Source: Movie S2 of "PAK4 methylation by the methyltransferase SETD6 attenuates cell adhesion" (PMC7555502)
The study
The authors ask how methylation of the kinase PAK4 at lysine 473 by the enzyme SETD6 affects the adhesion and movement of human MDA-MB-231 breast cancer cells. They compare cells stably expressing an empty plasmid, Flag PAK4 wild-type, or Flag PAK4 K473R, a mutant that SETD6 cannot methylate at this site.

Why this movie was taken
It is one of six movies of the single-cell migration assay. Sparse cells were serum starved overnight, then given complete medium with Hoechst (DNA stain) and imaged every 5 min for 4 h with a 20x objective on an automated microscope. This file is one greyscale brightfield-type panel; no Hoechst colour is evident. The multicoloured line is a migration track from TrackMate (Fiji); its colour code is not explained. Which of the three cell lines is shown is not labelled and is unsure. No clock or scale bar is visible.

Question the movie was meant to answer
How does a single cell move, and what shape does it have, over the 4 h?

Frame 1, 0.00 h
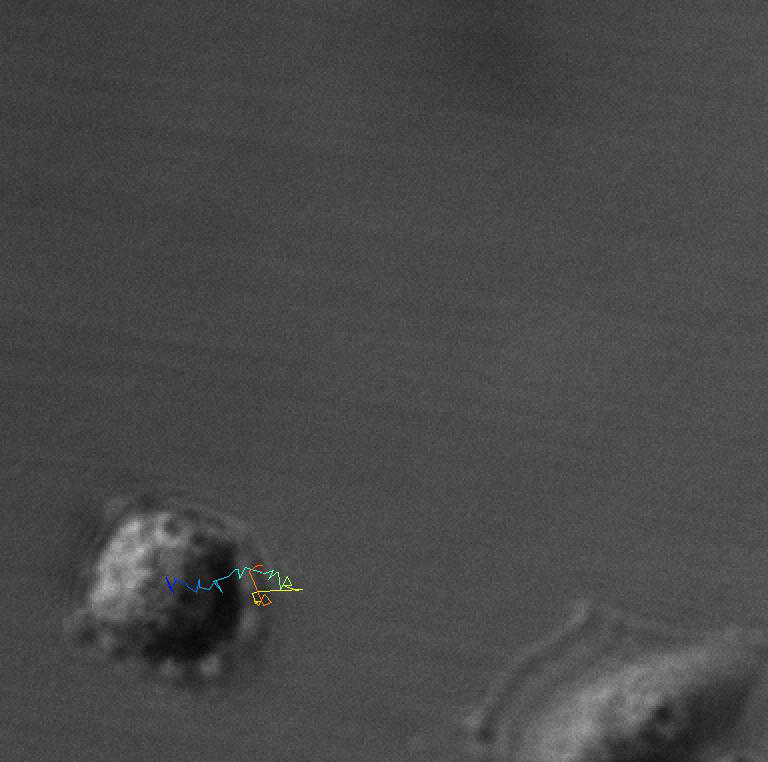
A lone MDA-MB-231 cell, from a mesenchymal-like, invasive breast cancer line, has just been returned to serum after overnight starvation. Such cells normally crawl by pushing out actin-rich lamellipodia under Rac and Cdc42 control, gripping the substrate through integrin adhesions, and pulling the rear forward with myosin II. In other work, lowering PAK4, a Cdc42 effector, slowed migration of this same line (PMC3740299), and PAK4 has been tied to adhesion turnover (PMC6915307). The experiment asks whether SETD6 methylation of PAK4 at K473 alters that grip and the resulting movement; which PAK4 line this is remains unknown.

At the start the tracked cell is compact and weakly spread. Its steep relief shading indicates a tall, rounded body, and small knobs around its edge are probably blebs or short retraction remnants. A faint, thin rim may be an early lamella, but no dominant leading edge shows polarity. Starvation could have weakened its adhesions, though rounding for mitosis or stress is also possible. The neighbour, in the same medium, is flattened behind a broad, ridged lamella, so the conditions do permit spreading.

The full track is already drawn; one end lies over the cell body, probably its starting point, and the path wanders over about three quarters of a body width. It is plotted in image coordinates, so any movement of the dish under the camera would be counted as cell travel.

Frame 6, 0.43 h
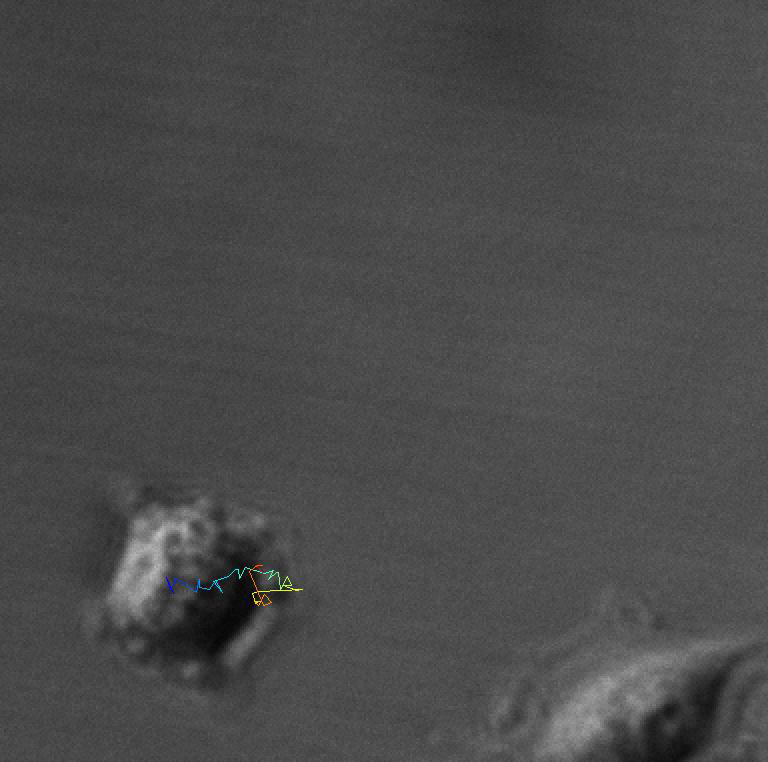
The tracked cell is gaining corners and taut edges, but it has hardly begun to travel: it stays tall, poorly spread and almost fixed on its substrate. Along its lower flank on the neighbour's side, scattered knobs give way within about 10 min to a smooth, straight margin that persists. The band beside it is probably the optical fringe of a steep edge rather than a thin lamella. The initially round outline becomes angular, as expected if a few adhesion sites hold the corners while myosin II tightens the cortex between them. Small tags linger at the rear corners, which have not been left behind, so they are probably attachments or short protrusions still holding the rear.

The body appears to advance by about an eighth of its width, but a speck lying on the substrate slides the same way by most of that distance. The dish is drifting, and the cell's own shift is only a few hundredths of its width. Persistent rim activity and angularity weaken the mitotic-rounding idea without excluding it.

The neighbour's interior barely moves in the image, so against the drifting substrate it eases slightly toward the tracked cell. Its smooth lamella breaks into ruffles, then thins and partly withdraws, probably because its adhesions there are weakening. The PAK4 line cannot be inferred from either behaviour.

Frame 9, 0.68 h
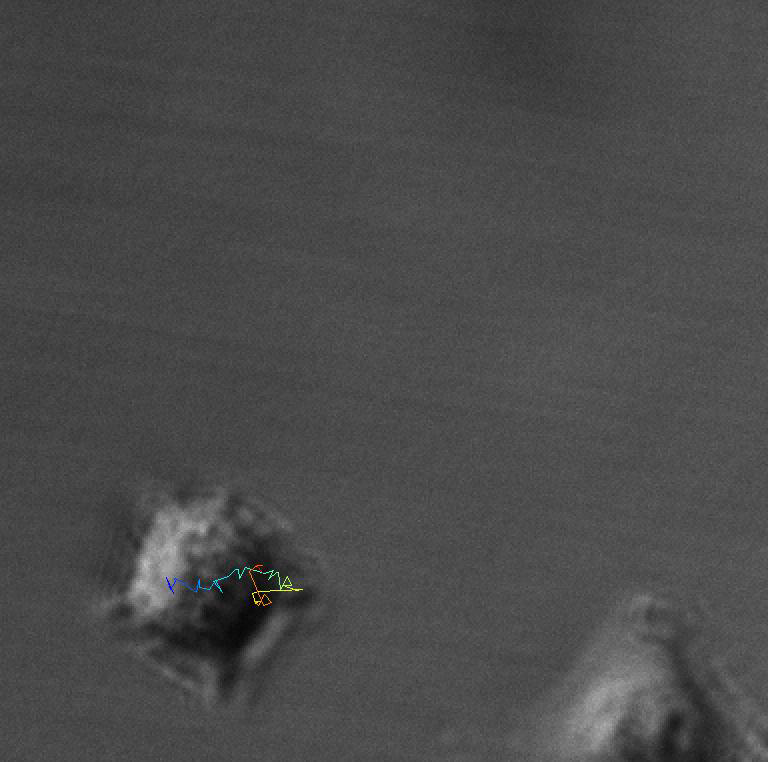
The tracked cell is extending thin margins beyond its tall body on several sides while its body stays where it was. Along its underside, the remaining knobs give way by 0.60 h to a thin skirt with a straight outer edge, which by 0.68 h meets the older straight flank at a pointed corner. A similar thin band forms on the opposite front flank. Actin polymerisation probably pushes these margins out, while new adhesions hold the corners and contractile actin bundles straighten the edges between them. The older straight flank has kept its shape for over 15 min, as expected of a margin held under tension between two anchors.

The body's apparent forward step, about a tenth of its width, is nearly all dish drift, since a substrate speck moves equally far. The tag at the rear corner keeps its place beside the body. Spreading without travel suggests that the cell is still building its grip. Its continued remodelling further weakens the mitotic-rounding idea.

The neighbour loses its broad side lamella by about 0.6 h and narrows into a peak with a ruffled tip, probably shifting its protrusion to that site as contraction draws in the released flank.

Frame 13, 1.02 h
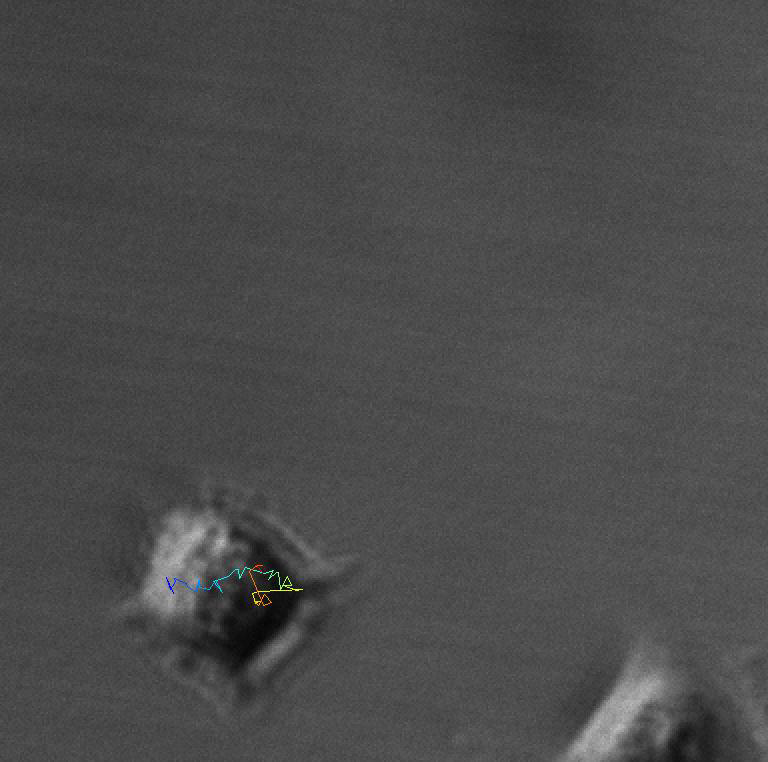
The tracked cell is concentrating its protrusion at the front corner facing its neighbour, while its body and rear stay almost in place. The margins remodel throughout: by 0.94 h its upper front flank breaks into short knobs and ruffles, and by 1.02 h these give way to a smooth, taut band running into a new pointed extension at the front corner. Actin assembly probably drives the ruffling, with new adhesions at the tip then anchoring contractile bundles that straighten the edge, as on the lower flank, whose ridge persists.

Over the same last step, the tag at the upper rear corner disappears, perhaps as a weak attachment lets go. The rear edge itself has not measurably advanced over the substrate; the small forward shift seen in the image is that of the drifting dish. The cell has therefore pointed a protrusion forward before its tall body follows.

The neighbour's ruffled tip vanishes by 0.94 h and its peak draws back, so the suggested switch of protrusion to that site was at most brief; net retraction fits better.

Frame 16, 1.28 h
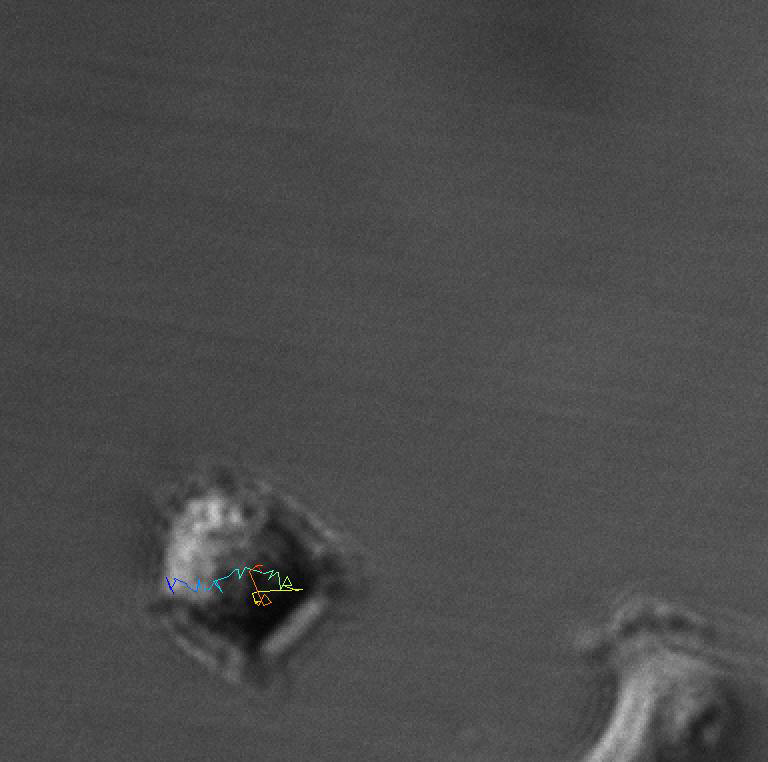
The tracked cell begins a small real advance of its rear, but it has not kept the front extension. Its upper rear corner sends out a knobbly protrusion by 1.11 h that thins to spikes by 1.19 h and mostly shortens to a fringe by 1.28 h. This is probably a competing protrusion that failed to adhere firmly, with retraction fibres or filopodia left as it withdrew. Measured against the substrate, the rear edge moves in after 1.11 h by less than a tenth of a body width, and the lower rear tag shortens, as expected if myosin II tension releases weak adhesions. The rest of the apparent step is dish drift.

The pointed front corner blunts over the same period, so the focused protrusion noted earlier was short-lived. The straight flank edges survive as the body shifts slightly, so the adhesions at their ends either slide or turn over.

The neighbour resumes protruding: a small rounded ruffle or bleb at 1.19 h gives way to a broad, folded lamella by 1.28 h, so its earlier retraction was one phase of a protrusion–retraction cycle.

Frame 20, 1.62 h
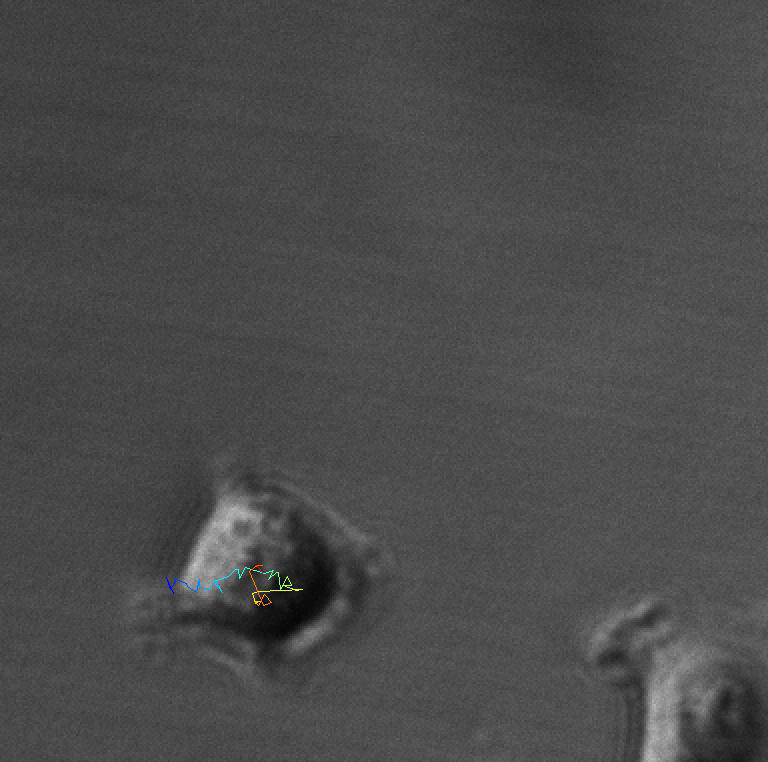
The tracked cell is rounding out its front and pulling in its upper rear, while a new protrusion at the lower rear corner competes. From about 1.53 h the lower flank ridge continues around the front corner as a curved rim. By 1.62 h the straight ridge is shorter and the front rounder, suggesting that the margin has filled out between the old anchored corners and some of the tension holding the edge straight has eased. The rim itself is probably the fringe of a steep margin, so it is not evidence of a broad lamella; faint lobes just outside it may be small protrusions.

Fine spikes along the upper edge at 1.36 h largely disappear, and a knob left beyond the upper rear corner is gone by 1.62 h. The rear flank then becomes smooth and slanted, mostly in the last step, as its upper corner is drawn in by roughly an eighth of a body width relative to the substrate. This fits adhesion release under myosin II tension. The body as a whole gains only about a twentieth of its width once dish drift is removed. The frilly lower rear extension, prominent only at 1.62 h, could be a fresh ruffle or a stretched, still-attached tail.

The neighbour's broad lamella forms a smooth arc, then ruffles, narrows by 1.53 h and returns as a folded lobe, supporting the protrusion–retraction cycle.

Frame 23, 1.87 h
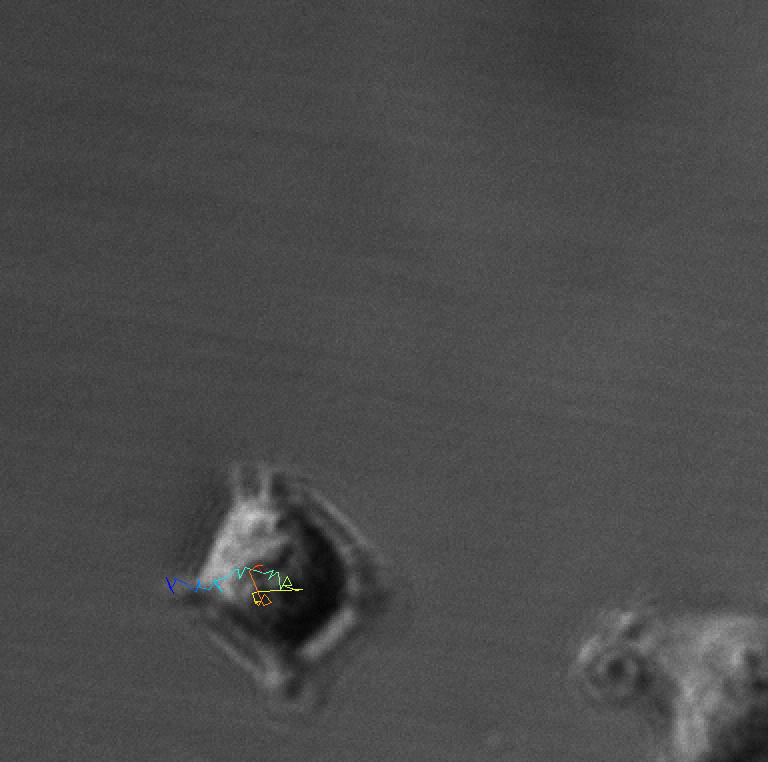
The tracked cell is tightening into a kite shape anchored at its corners, with little net travel. The frilly lower rear extension collapses by 1.70 h to a thin tail and then a short tag, so it did not become a lasting protrusion; whether it was a failed ruffle or a releasing tail stays open. The faint straight band along the lower rear flank lengthens and sharpens, matching those on both front flanks. Contractile actin bundles probably span the corner adhesions here, so the easing of edge tension suggested at 1.62 h was at most brief.

Protrusive activity is now mostly at the corners: knobs at the front corner fade by 1.87 h, a forked spike persists at the upper rear, and the bottom corner extends a small tip. Several competing adhesion sites may hold the cell in balance. The body shifts forward, back and forward again, with a net gain over the substrate of only a few hundredths of its width, while the dish drift continues more slowly.

The neighbour's lobe shrinks, then re-expands by 1.87 h into a rounded, ring-like fold, probably a curling ruffle.

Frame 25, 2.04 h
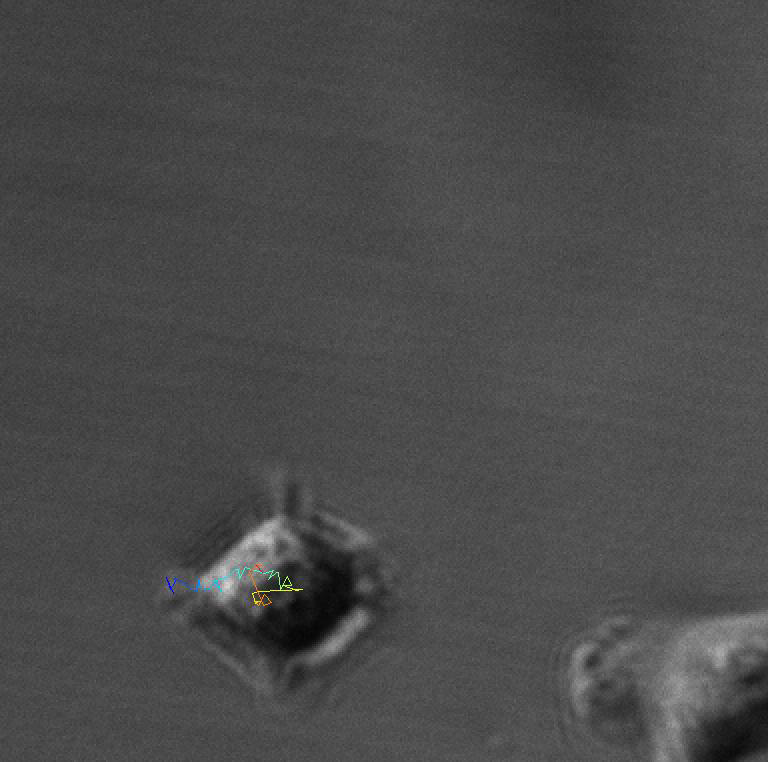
The tracked cell is releasing its upper rear and pulling that flank inward, turning the kite into a wider, lower diamond. Most of this happens after 1.96 h: the upper rear corner moves forward and down toward the body, and the steep flank below it becomes a straight slope. Myosin II tension probably slid or released the adhesion there. The forked spike shifts with the corner instead of staying behind, so it is probably a carried protrusion or a mobile attachment rather than a fixed retraction fibre.

The lower rear corner still holds and sends out a short, frilly extension, so the rear is not freed as a whole and the cell's centre advances only slightly. The upper front band sharpens to a point at 1.96 h, then shortens, while small knobs reappear at the front corner. The lower front ridge persists, probably the most stable anchored margin.

The neighbour's ring-like fold opens into a broader lobe with a thin rim by 2.04 h, fitting a ruffle that settled into a spreading lamella.

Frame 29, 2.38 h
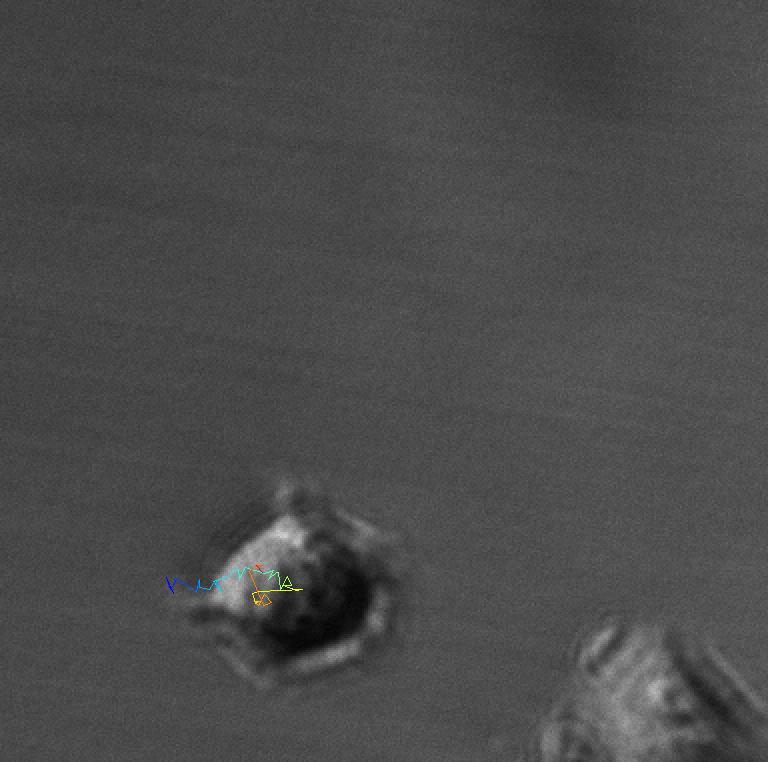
The tracked cell is reshaping its front, turning the angular diamond into a rounder margin, and makes a small genuine advance. From 2.21 h the straight lower front ridge breaks up near that corner, and by 2.30 h a continuous curved rim runs around it. This repeats the 1.62 h episode, so the cell probably alternates between straight edges under tension and a rounder front in which the margin fills out between adhesions. Its outline covers no more area than before, so this is reshaping rather than net spreading, and the rim more likely marks a steep edge than a new lamella. The ridge noted as the most stable margin is therefore remodelled too. The bottom corner's small tip blunts only by 2.38 h, probably as its attachment weakens.

The dish has now stopped drifting, and the body still advances by slightly less than a tenth of its width, mostly by 2.21 h. A narrow tail at the lower rear and a frayed spike at the upper corner persist, so rear release remains incomplete.

The neighbour's lobe fragments and shrinks by 2.21 h. Its flat upper margin then collapses into steep flanks, leaving a ruffled peak, probably because adhesions on that side released. Its bulk shifts toward the tracked cell, so the two cells approach each other over a still substrate.

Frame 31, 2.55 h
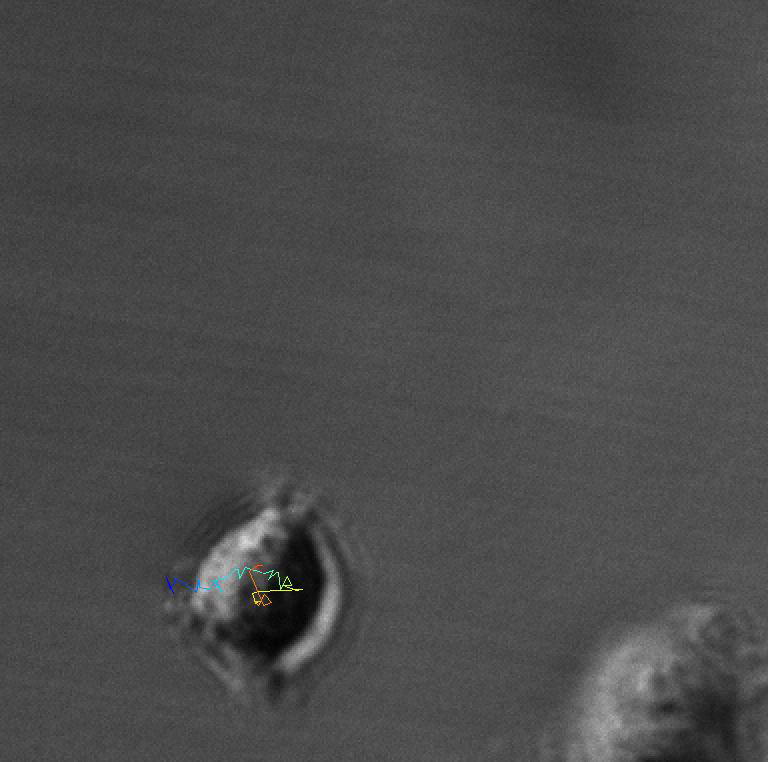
The tracked cell loses its front attachment and recoils toward its old rear, interrupting the slow advance. At 2.47 h it is still pulled out at several corners, with a longer, thicker tail at the lower rear, a new leg at the bottom and knobs at the front corner. By 2.55 h the front corner has collapsed and the body has jumped back by roughly a fifth to a quarter of its width, leaving a smooth arc between the upper and bottom corners, which hold nearly in place. Front adhesions probably failed under myosin II tension, leaving a contractile margin bowed between the two remaining anchors. The shading along this margin nearly doubles in contrast, suggesting that the edge became taller and steeper as it drew in. The rounded front of 2.38 h was therefore not firmly attached.

The rear margin moves back over the tail's site and becomes knobbly. The tail may have anchored the recoil, or new protrusion there may have pulled the body.

The substrate is still, so the recoil is the cell's own. The track's one long backward step fits it. The neighbour's interior barely moves while its peak rounds into a dome, so it does not share this recoil.

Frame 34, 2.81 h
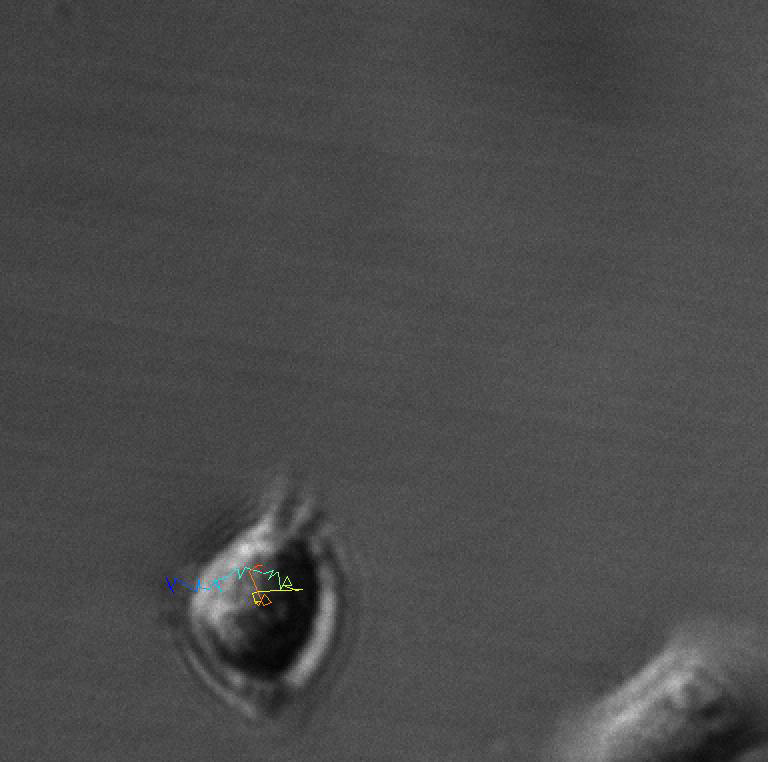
The tracked cell is settling after its recoil into a lemon shape stretched between its upper and bottom attachments, rather than crawling on in reverse. The knobs at the old rear vanish by 2.64 h, and a small spike there at 2.72 h is also gone by 2.81 h, so neither became a leading margin. This weakens the idea that new protrusion at the rear pulled the body back.

The body then shifts toward the bottom corner by slightly less than a tenth of its width, mainly after 2.64 h, over a substrate that stays still. The paired spikes at the upper corner stay nearly in place and lengthen, probably as still-attached retraction fibres. The bottom legs merge into a blunt tip, and a smooth curved band extends from it along the lower rear flank, probably another taut margin held between adhesions; a thin lamella is possible but not shown. Knobs on the upper front flank at 2.72 h partly smooth out again.

The neighbour's dome lowers into a straight, ridged slope, and its thin ruffle at 2.64 h is lost, probably from renewed tension across its flank.

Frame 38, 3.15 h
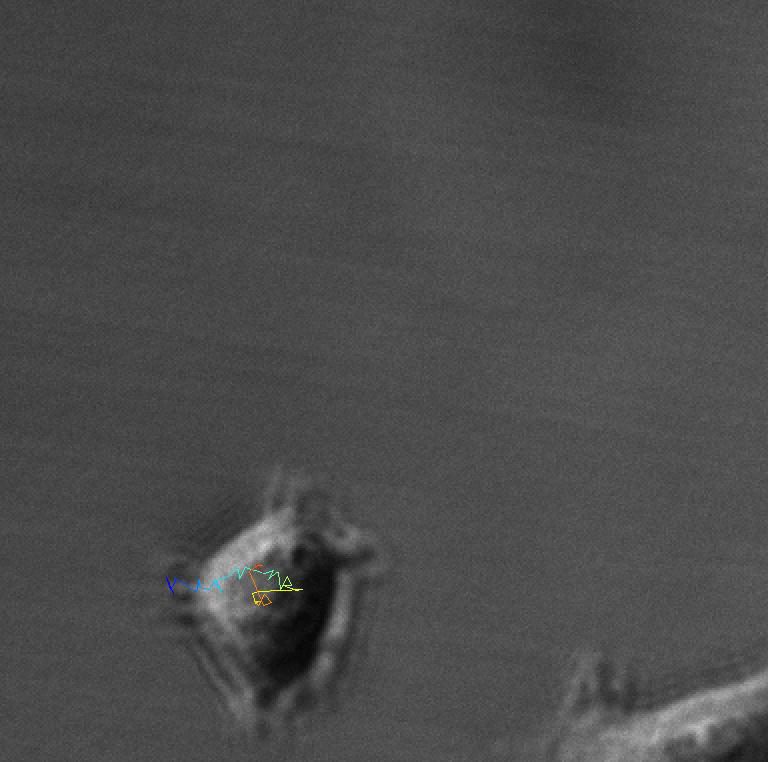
The tracked cell is re-polarising into several corners after its recoil, turning the lemon back into an angular, many-pointed shape with little net travel. Small knobs reappear at the old rear by 2.89 h and draw out into a pointed, spiky corner by 2.98 h, while the bottom tip lengthens into legs. The lower rear band straightens between these two points, as expected if new adhesions there anchor contractile actin bundles. The smooth front rim then shortens and becomes uneven, and a spike at the upper front corner at 3.06 h becomes a branched, hooked extension by 3.15 h. Actin assembly is probably re-exploring the side that lost its grip at 2.55 h, but rear and bottom protrusions still compete, so no single front dominates.

The neighbour's upper slope sinks steadily, probably as contraction or spreading lowers that flank. On its side facing the tracked cell, a rounded ruffle or bleb at 3.06 h gives way to a spiky fringe by 3.15 h, another start of its protrusion cycle.

